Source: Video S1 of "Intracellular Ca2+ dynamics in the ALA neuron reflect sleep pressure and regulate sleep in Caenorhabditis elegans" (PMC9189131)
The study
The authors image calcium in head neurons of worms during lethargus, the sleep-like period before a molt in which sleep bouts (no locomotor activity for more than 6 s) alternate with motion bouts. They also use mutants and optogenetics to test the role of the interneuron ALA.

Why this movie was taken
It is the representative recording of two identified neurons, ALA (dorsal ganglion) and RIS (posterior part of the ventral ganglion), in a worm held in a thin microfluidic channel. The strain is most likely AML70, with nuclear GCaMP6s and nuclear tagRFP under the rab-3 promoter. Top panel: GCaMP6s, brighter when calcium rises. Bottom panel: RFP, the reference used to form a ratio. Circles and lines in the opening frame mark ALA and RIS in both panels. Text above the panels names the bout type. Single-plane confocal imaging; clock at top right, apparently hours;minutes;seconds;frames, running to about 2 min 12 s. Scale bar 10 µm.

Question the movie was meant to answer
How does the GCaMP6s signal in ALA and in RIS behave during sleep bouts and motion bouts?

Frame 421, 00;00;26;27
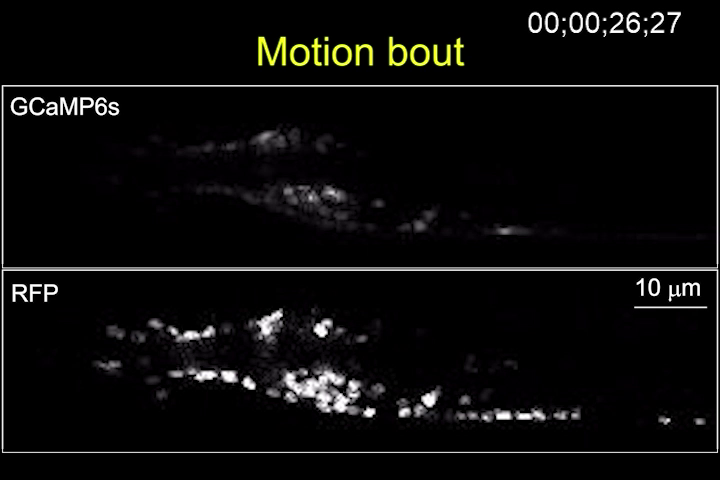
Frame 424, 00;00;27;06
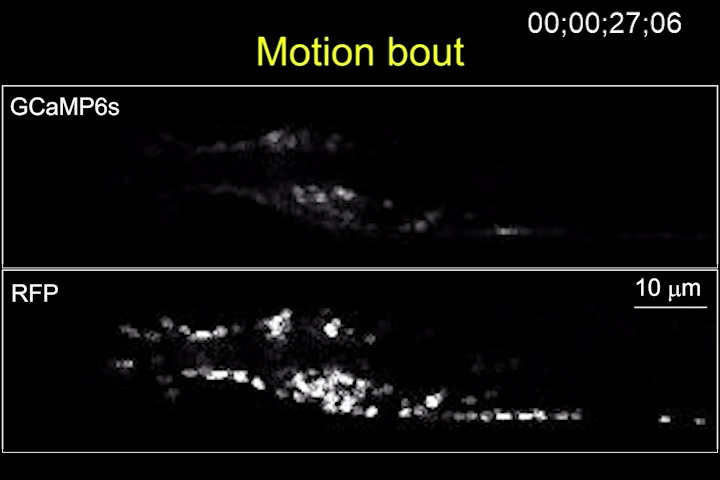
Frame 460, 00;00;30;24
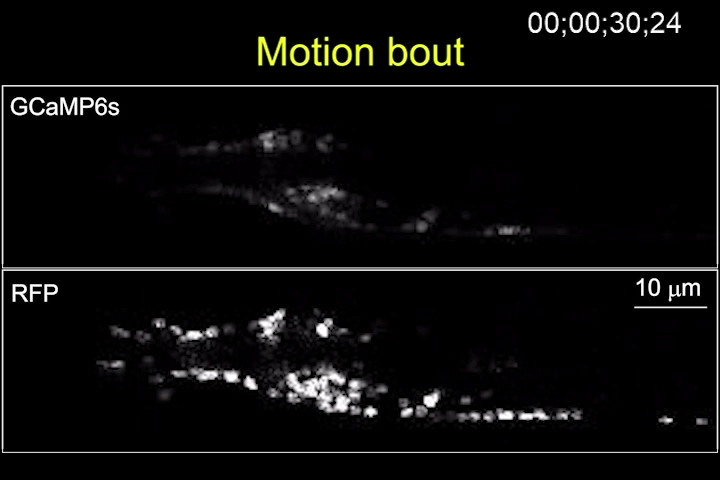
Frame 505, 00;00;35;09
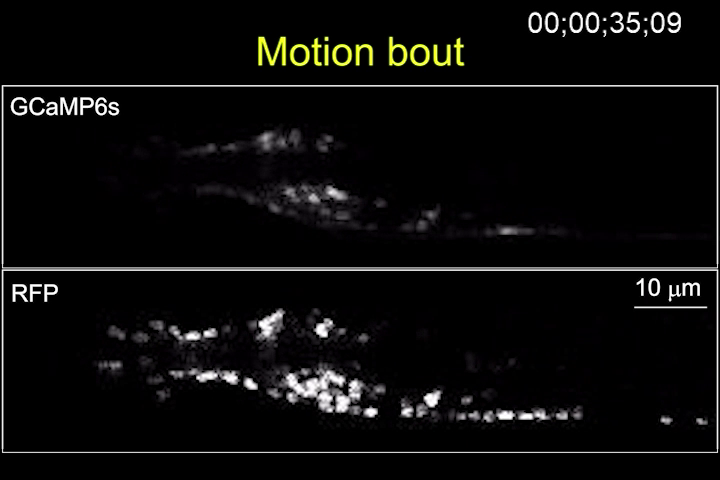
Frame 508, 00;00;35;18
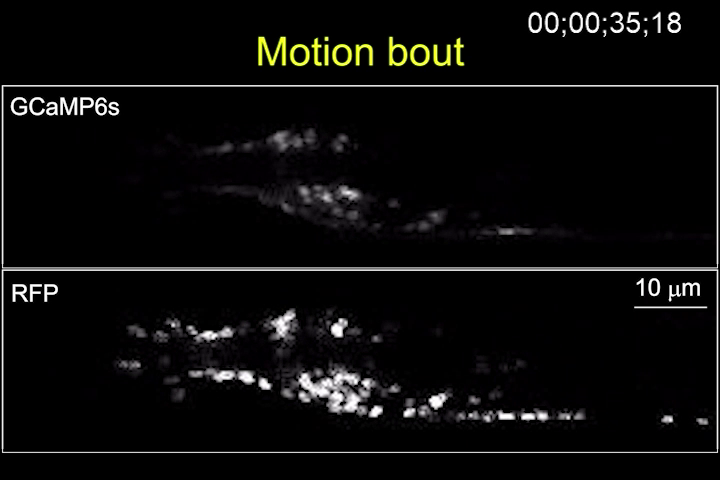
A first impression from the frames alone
A repeating two-phase neuronal sequence accompanies three head retractions 8 to 8.5 s apart. Frames: upper ventral neurons brighten for 3 s or more before each retraction (about 27, 35.4 and 43.5 s) and fade after it. The front-edge neuron brightens about 1 s after each retraction and peaks near release. Known: in awake worms, reversal interneurons are followed by turn and head motor neurons at the end of a reversal. Inference: this may be a short form of the reversal-to-turn motor sequence, run repeatedly in a brief wake episode of lethargus. With no identities, this is only a candidate.

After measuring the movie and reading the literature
Opposing neurons alternate with a waking worm's head retractions
In one sleeping worm that briefly woke, a few head neurons brightened about ten seconds before it visibly moved, and then took turns with a few others as the head pulled back and relaxed three times.

Three limits come first. No cell here is identified, no paralysed recording exists to separate command from feedback, and the paper's other two movies carry no calcium signal. Everything rests on one animal and one motion bout. 

Within that bout the pattern is real. The head was pulled back three times while the nerve cord moved much less. Nuclei on the upper edge of the ventral ganglion climb while the head is extended, turn down at each retraction and turn up again at release. The front-edge nucleus stays dark until the first retraction, then climbs in all three and decays between them. RFP in these cells is nearly flat and neighbours move oppositely, so focus and misregistration are poor explanations. But few cells do this: of 28 automatically placed spots, two pass as upper type, two as front type, and 24 as neither. Some hand-placed cells follow only weakly. I therefore claim a few opposed cells, not a brain-wide cycle. 

The movie clock is not real time. This recording was made at 6.67 frames per second and plays at ten; its movement spikes fit Figure 1C after about 1.5-fold stretching. Retractions were about 13 s apart, not 8 to 8.5. 

The likeliest cause, by inference, is the known alternation of forward and backward motor-command cells, with the first reader's labels swapped: reversal cells should not fall through a backward pull. That a retraction is an attempted reversal is untested. The front-edge cell lags movement every time, so stretch sensing or motor output stays a serious rival. 

The part the first reader understated is the lead. Seven of 28 spots rise more than 1.5-fold before the head moves; six fitted upper cells begin about 8-13 real seconds ahead of the first movement and also ahead of the 'Motion bout' label. RIS falls over the same period, but it is not clearly first. Sub-pixel drift is slightly larger then, and movement outside the plane cannot be seen. 

The source's Figure 1B-C plots these rises without comment; Figures 2, 3, S1 and S2 follow ALA or VA2. The nearest paper I opened, PMC7053779, already holds that forward and reverse states cycle in lethargus motion bouts, and PMC7014571 shows such antagonism across the brain and without movement. This is a new case of a known kind. What is left as new, the early rise of some cells before waking movement, is one event of one; Nichols 2017 was not opened and may contain it. Identified-cell imaging over many wake-ups, with a paralysed control, would decide.

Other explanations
(1) First reader's version, reversal interneurons then turn/head motor neurons: 0.12. Against: upper cells fall through retraction and re-rise at release, and F starts within 0.7 clock s of onset. Not excluded: upper cells build up to trigger a retraction that is not a reversal. 

(2) Front-type cells report stretch or head-muscle contraction, upper cells an arousal signal: 0.25. For: F lags movement in 3 of 3 cycles; 7 of 28 spots rise before movement whether or not they alternate. Against: upper cells also switch at the edges. The deciding test, recording in paralysed animals, cannot be run here. 

(3) Focus or registration artefact: 0.05 for the main cells. For: ventral template match falls to 0.83-0.86 in retractions; Q and RIS RFP dip. Against: RFP in U1, U3 and F is nearly flat; changes are several-fold, ramp over seconds, outlast release and are opposite in neighbours. For RIS and Q within the bout, artefact is a live explanation. 

(4) Defecation or ecdysis programme: 0.03. The 13 s interval is short for defecation (general knowledge); the gut was not imaged.

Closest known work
NEAREST, opened (passages): PMC7053779 (Maluck 2020). Its model of lethargus states that in motion bouts 'the nervous system still cycles between forward and reverse states', and reports PVC and RIM activity before RIS activation. Same: forward/reverse alternation in lethargus motion bouts. Left as new: simultaneous nuclei showing the opposition cycle by cycle, and a rise of some cells before movement at a wake-up; both from one bout. 

PMC7014571 (Kaplan 2020; passages opened): anticorrelated forward and reverse cells cycling near 0.05 Hz in awake adults, also when immobilised. Here about 0.08 Hz real time, in lethargus. 

PMC6736843 (Steuer Costa 2019; passages opened): RIS signals at locomotion stop and reversal in adults; no population recording. 

Abstract only: PMC6624016 (predicts motor commands up to 30 s ahead) and PMC8439659 (population decoding of locomotion). 

Not opened: Nichols 2017, cited by the source for low activity in lethargus; it may already contain waking dynamics.

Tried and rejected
Whole-group wording: withdrawn, as only 2 + 2 of 28 automated spots pass. RIS-first order: withdrawn, unresolved against U1b and U6. 'Opposing group silent before movement': holds for F and U5, not for D1 (x1.35). Focus or registration artefact for U1, U3, F: rejected on flat RFP and opposite neighbours. Purely movement-driven signal for the upper cells: unlikely, since they rise with no detectable movement, but out-of-plane or body movement cannot be excluded. Clock at face value: rejected. Replication: impossible in mmc3 and mmc4. Circular-shift null: only three cycles, weak.

